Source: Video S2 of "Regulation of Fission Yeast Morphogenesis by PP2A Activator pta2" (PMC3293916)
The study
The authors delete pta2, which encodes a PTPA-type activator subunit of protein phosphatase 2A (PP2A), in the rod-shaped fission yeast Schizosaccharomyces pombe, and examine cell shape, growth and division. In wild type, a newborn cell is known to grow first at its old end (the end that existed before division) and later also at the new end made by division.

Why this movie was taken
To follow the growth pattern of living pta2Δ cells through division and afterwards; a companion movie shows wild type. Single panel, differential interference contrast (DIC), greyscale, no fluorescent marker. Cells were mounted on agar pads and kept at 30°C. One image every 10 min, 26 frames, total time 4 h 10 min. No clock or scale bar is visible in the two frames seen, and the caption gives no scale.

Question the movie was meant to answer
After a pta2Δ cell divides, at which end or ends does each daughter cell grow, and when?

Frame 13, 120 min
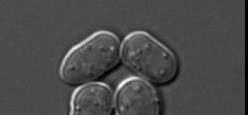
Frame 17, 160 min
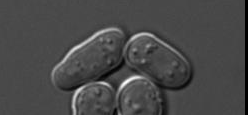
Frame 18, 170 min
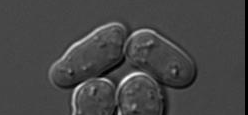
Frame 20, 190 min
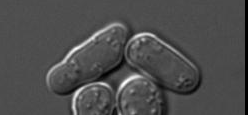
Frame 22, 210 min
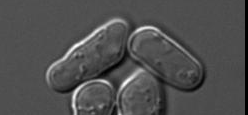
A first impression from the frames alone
Sisters differ in opposite directions: one starts its new end early, the other never starts it. From 120 min the left daughter extends both ends, measured against its fixed neck, with new-end gain already present by 160 min, about 50 min after separation. The right daughter grows only at its old end and septates with its birth dome unchanged. My earlier notes cite a wild-type mean of about 75 min after septum splitting for new-end start. One sister is therefore possibly early and the other skips the step altogether. A simple block or delay without Pta2 would not predict both. Losing Pta2 may loosen control of the switch, or the two sisters may inherit unequal polarity factors. Early wall rounding could account for some of the left cell's first new-end gain.

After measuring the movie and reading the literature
One sister grows both ends, other only one
In the one complete sister pair filmed without Pta2, one yeast daughter lengthened at both ends soon after division while the other lengthened only at its inherited end; this is the source paper's own main result, illustrated there with the same two cells.

Fission yeast daughters normally restart growth at the end inherited from the mother and later at the end made by division. Do the two sisters filmed without Pta2 break this rule in opposite ways?

First, what counts against it. The movie holds one complete sister pair. Sister comparison in wild type, wall marks and polarity reporters were all unavailable. Of two wild-type cells I measured, one barely moved its new end in the first hour, but the other had moved it about 5-8 pixels by 50-60 min and about 20 by the end (read by eye). The paper's own figure also marks a wild-type cell growing at both ends at 30 min. So "early" is not secure for this one mutant cell.

What is seen, in 1 of 1 pair: after aligning each cell on its side wall, the left sister's new end advanced 9-11 pixels by 50 min and 15-17 before division, beside an old-end gain of 18-21. The right sister's old end gained 22 pixels while its new end shifted 0-2.3 net over five alignment choices; the two weakest choices wandered up to 6 pixels at one frame. Both made septa at about the same time. Wall rounding cannot account for the left gain, since the sister's end came from the same septum without a similar advance. Both wild-type cells eventually moved their new end, so the right sister's failure to start is the firmer departure.

The finding is in the paper. It reports one bipolar and one monopolar daughter in 76% (n = 41) against none in wild type (n = 39), cites this movie, plots both kinds of tip curve, and prints this very pair with arrows. Those population data, not this movie, support "early": the average wild-type new end starts after about 50 min, not the 75 the first reader used.

The cause is untested here. The paper argues for excess active Cdc42: it is raised 2.9-fold, and deleting gef1 lowers mixed pairs to 33%. That does not explain why only one sister is released. Inheritance is a candidate, since all 37 bipolar daughters carried the earlier scar. Later work on growth memory suggests that a daughter receiving a non-growing end may start both ends, but half of bipolar mothers also give mixed pairs, and the movie shows no scar.

The nearest known work is the source itself; nothing in the observation is new. A side note: the text swaps the two growth rates relative to Fig. 5F, and the movie sides with the figure.

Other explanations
1. Ordinary wild-type spread explains the LEFT cell's timing. For: WT2 and the wild-type cell with two arrows at 30 min in Fig. 5D. Against: WT1 and the averaged curves. About 30% for this left cell taken alone; about 5% for the whole mixed pair, since both wild-type cells started the new end and the right sister did not.
2. Wall rounding gives the left gain. Against: 15 px over about 80 min, and the sister's new end from the same septum shows no lasting advance like it. May add 1-3 px early. About 4%.
3. Drift, rotation or focus. Flank NCC 0.95-0.99 left, 0.89-0.97 right; the left result holds over four patches; right patches differ by a few px. About 4%.
4. Neighbour contact blocks the right new end. It is clear of contact at 140-150 min and the left end advances beside it. About 5%; not tested directly.
5. Unequal inheritance (scar or growth history) decides which sister is released. Compatible with the main explanation; about 50%; needs wall marks, cannot be run here.

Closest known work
PMC3293916 (the source, opened): same finding, same cells. Nothing in the observation is left as new.
PMC3475658 (opened, passages): fic1Δ, one daughter starts its new end and the other fails; differs in being a failure of new ends tied to cytokinesis.
PMC13741952 (opened, passages): growth memory through Rax1/Rax2; states that daughters inheriting a non-growing end are precociously bipolar in gef1Δ; pta2 not found in the passages returned.
PMC4737401 (opened, passages): cki3Δ starts new ends early through Tea1; no sister mismatch seen in those passages.
PMC6080602 (opened, passages): Gef1, Scd1 and Rga4 coordination; no sister mismatch seen.
for3Δ and rga4Δ parallels are known to me only as cited by the source (its refs 20 and 33).

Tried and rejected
Fixed-axis kymographs mix drift with growth. The main right-cell patch is partly circular; alternatives were run and the shortest ones slide. The first frame-difference test wrapped in 8-bit arithmetic (redone). Wild-type runs failed on image format and were redone. My first draft leaned on a single still wild-type cell (WT1); a second cell (WT2) weakened that contrast. The lower mutant pair was examined for a second count: one top grows late and the other little, but the bodies are cropped and end identity is unclear, so it is not counted. The mother's scar and growing end could not be seen. Not run, because the data do not allow it: wall-mark kymographs, many sister pairs, CRIB and Tea1 reporters.

